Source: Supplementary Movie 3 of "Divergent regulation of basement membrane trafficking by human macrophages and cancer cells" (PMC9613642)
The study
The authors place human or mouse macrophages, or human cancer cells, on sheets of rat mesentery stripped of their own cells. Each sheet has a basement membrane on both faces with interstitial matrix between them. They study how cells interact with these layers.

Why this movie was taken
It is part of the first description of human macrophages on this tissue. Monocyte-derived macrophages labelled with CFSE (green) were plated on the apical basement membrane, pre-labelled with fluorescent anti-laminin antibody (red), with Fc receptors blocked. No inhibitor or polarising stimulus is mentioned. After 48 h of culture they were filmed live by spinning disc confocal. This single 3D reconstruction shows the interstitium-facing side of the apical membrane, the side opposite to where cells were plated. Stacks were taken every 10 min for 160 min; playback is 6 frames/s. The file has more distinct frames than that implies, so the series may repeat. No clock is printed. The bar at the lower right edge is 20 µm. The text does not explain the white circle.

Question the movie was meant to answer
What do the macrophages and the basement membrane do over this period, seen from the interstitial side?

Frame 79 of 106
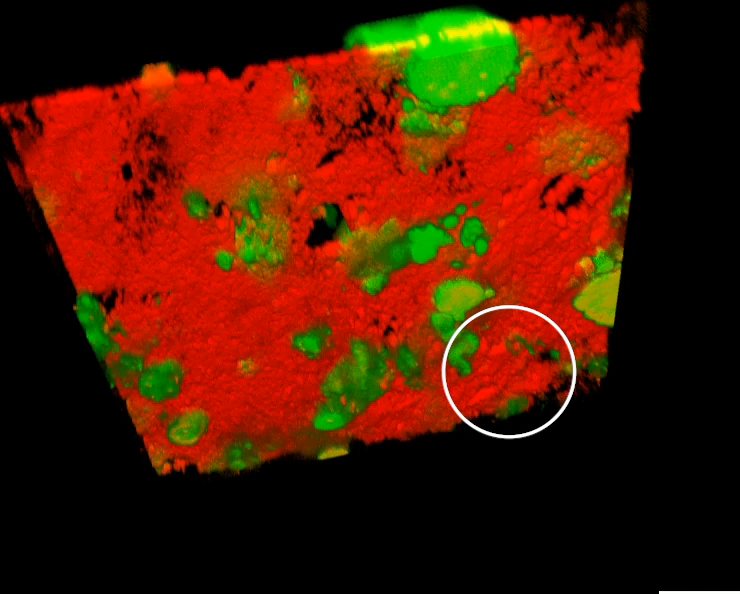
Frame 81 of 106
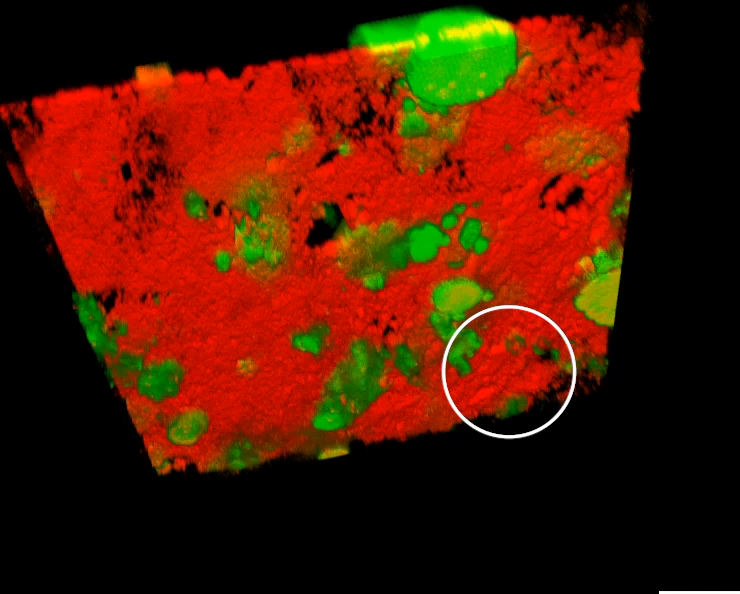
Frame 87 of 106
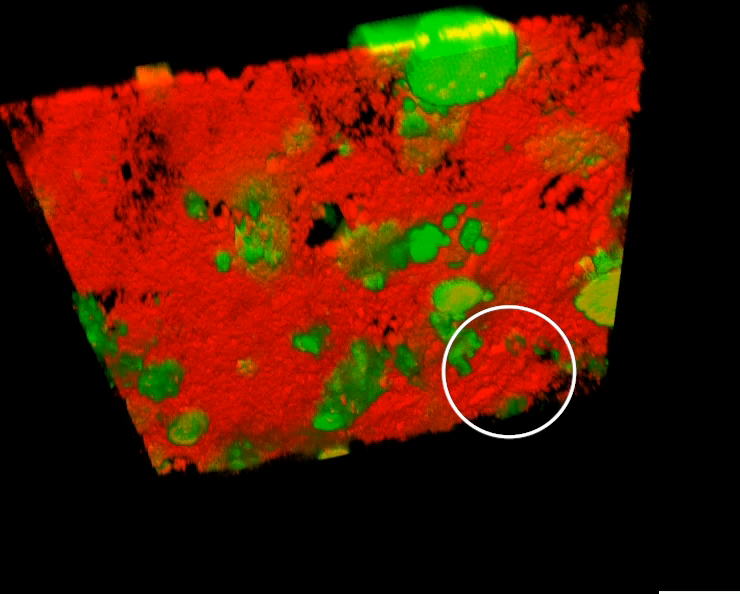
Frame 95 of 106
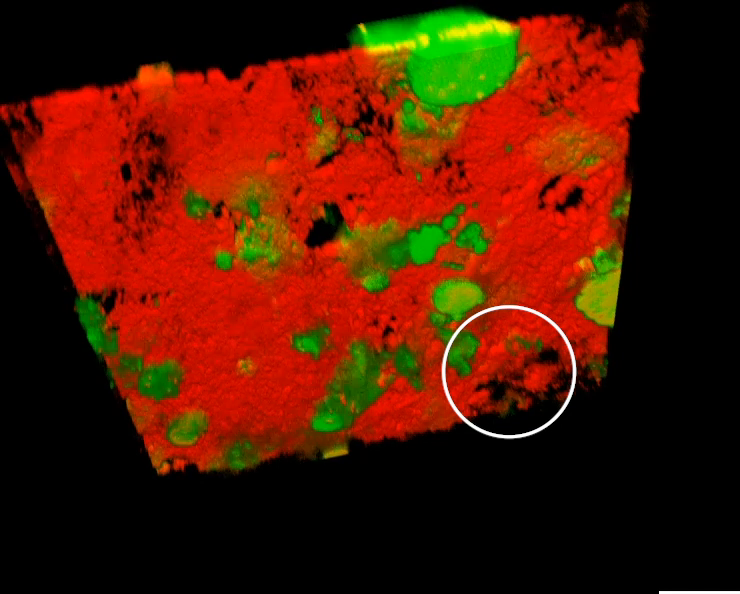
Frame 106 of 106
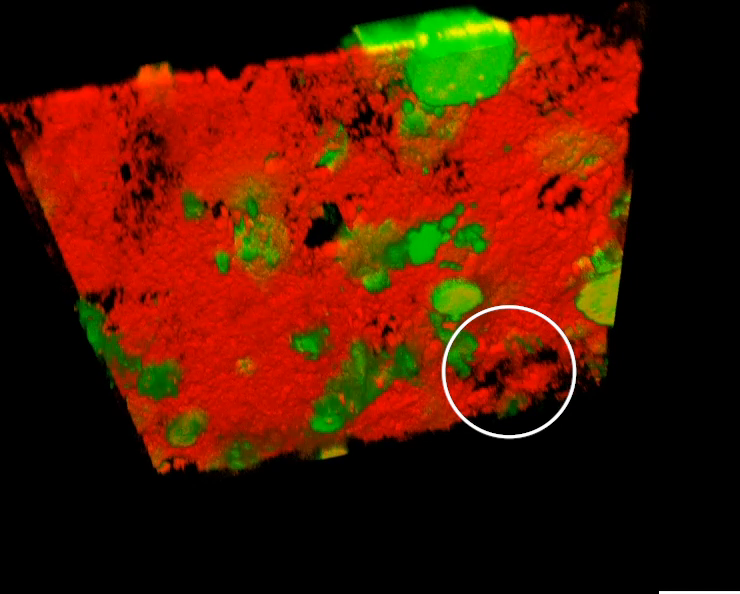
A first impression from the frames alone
Basement membrane opens in one stack step as macrophage parts withdraw from two sides. Frames: laminin stays strong through frame 87. By frame 88 (the next stack) a ragged area with laminin islands is lost. The CFSE lobe at the lower margin collapses and the CFSE speck in the old gap disappears in the same step. No cell signal fills the opening, and it keeps nearly the same form in the next stack, so masking is unlikely. Inference: the pattern resembles mechanical failure on retraction, such as a plug or adhesion pulled out, possibly after proteolysis of unlabelled parts had weakened the sheet. Fast digestion within 10 min, or the sheet moving out of the imaged volume at this corner, is not excluded.

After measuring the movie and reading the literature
Membrane gap opens abruptly, then shifts position
At one site in one film, a patch of labelled basement membrane beside macrophages goes dark within ten minutes, but twenty minutes later most of that patch is no longer dark and the gap has moved, so the film does not show a lasting tear or that cells pulling back caused it.

Macrophages can dissolve a basement membrane, push through it or pull on it. The first reader saw a patch vanish in one stack step as two pieces of macrophage withdrew, and proposed mechanical failure on retraction. The tests that would settle this (raw z-stacks, faster imaging, a second label, inhibitors) are not available, and the one the film allows goes mostly against it.

The sudden loss is real in the rendered film: one opening, at one site, in 1 of 15 steps between stacks. Frames 87 to 88 are a genuine step. Laminin in the patch held at about 196 for five stacks, then fell to 94, while the rest of the sheet did not change. It is the largest local loss in the film. The sheet outline moved by less than a pixel and a cell cut by the volume face did not change, so whole-sample drift does not explain it. The first patch had not thinned beforehand; an upper part lost later had.

Both macrophage pieces do shrink in that step. But they shrank together by 40% or more in four steps, and the membrane opened in only one of the four. That was also the only step in which the lobe vanished entirely, so a role for retraction is not excluded.

The first reader stopped at frame 100. The gap keeps its form for one further stack. At frame 101 two thirds of it is no longer dark, and new darkness appears higher up; overlap is 0.20. Prelabelled laminin cannot be remade, so that part was moved or hidden (inference). This argues against digestion there and against a stable tear. Cell signal in the lobe also partly returns in that step, as a local dip out of the rendered volume would give. Against a simple dip, the returning texture differs from the original. Against a pulled tear, no laminin gathers at the lips.

My best reading is a mobile local displacement or splitting of a thin margin (about 45%), with a local z or rendering effect close behind (about 30%). Which cell, force or protease is responsible is untested.

The paper circles this place but does not describe it. It shows slow enlargement of one pore (Fig. 1i), widening and recoil over hours (Fig. 7), and no pore change without cells (Supplementary Fig. 3). A referee found force evidence in the movies unclear. Transient gaps from pulling by fibroblasts on mesentery are the nearest known result (PMC5640679). What remains new is one fast, relocating gap beside macrophages, of unknown cause.

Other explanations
1. Local z-excursion or rendering dropout, with no real hole (about 30%). For: site borders a margin already missing from the render; red and green vanish together and partly return together; Fig. 1h looks more continuous near this corner, though from another angle. Against: outline moves only about 0.1-0.9 px at 84->89, as at other steps; a flat-faced cell thought to be cut by the volume is unchanged (1623 to 1624 px; others 733 to 671 and 183 to 177); corner patch unchanged; loss is interior, with a bright island beyond it. These tests exclude a whole-volume shift, not a local dip. Two of the cut faces do shrink at 89->97 (1624 to 1554, 177 to 135), so a small global change before the gap moves is possible.

2. Proteolysis within 10 min (about 10%). For: macrophages perforate this membrane by MT1-MMP in the paper; the upper part dimmed for two stacks before loss. Against: no thinning of the first patch; signal returns over two thirds of the gap; Fig. 1i growth is slow (11.2 to 17.1 square microns in 160 min).

3. Tear triggered by a plug or adhesion pulling out (first reader; about 10%). For: lobe and speck vanish in the opening step, and only then does the lobe go to zero. Against: 3 of 4 joint withdrawals gave no opening; order within 10 min is unresolved; the opening does not stay.

4. Unlabelled or bleached cell part masking laminin (about 5%). For: CFSE is dim in places. Against: the lost and regained areas have ragged sheet texture, and no cell outline is seen.

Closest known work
Nearest, opened: PMC5640679. Cancer-associated fibroblasts on decellularised mouse mesentery; live imaging of transient, frequent gaps stretched by pulling, 6.2 microns mean; widening of laser holes needed myosin, not MMPs. Same: type of sheet, transient gaps, nearby cells. Differs: fibroblasts, reflection imaging, days of culture. Left as new: only that one such gap appears in one 10 min step beside macrophages and then relocates; its cause is untested.

PMC9613642 (source, opened): macrophage pores widen and recoil, over hours.

PMC6581915 (opened): zebrafish macrophages cross pre-existing collagen I holes in 5-30 min; holes sometimes shrink. No hole seen being torn open.

PMC9498339 (opened): breast cancer spheroids; perforations expand over hours, mainly by protease and actin.

PMC8394122, PMC8070162, PMC10605924 (abstracts only): force-driven disruption and long protrusions.

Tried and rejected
Repeated series: rejected; 16 distinct stacks. Global dimming, bleaching or whole-volume shift at 87->88: rejected. Gradual thinning of the first patch: not seen, while the same measure did detect dimming in the later-lost upper part. Withdrawal as a reliable trigger: not supported, 1 of 4. Laminin pile-up at the lips: not seen. Simple slide of a strip into the old gap: no consistent displacement. Areas in microns: abandoned, scale bars disagree. Searches for retraction-triggered tearing by macrophages: no match.

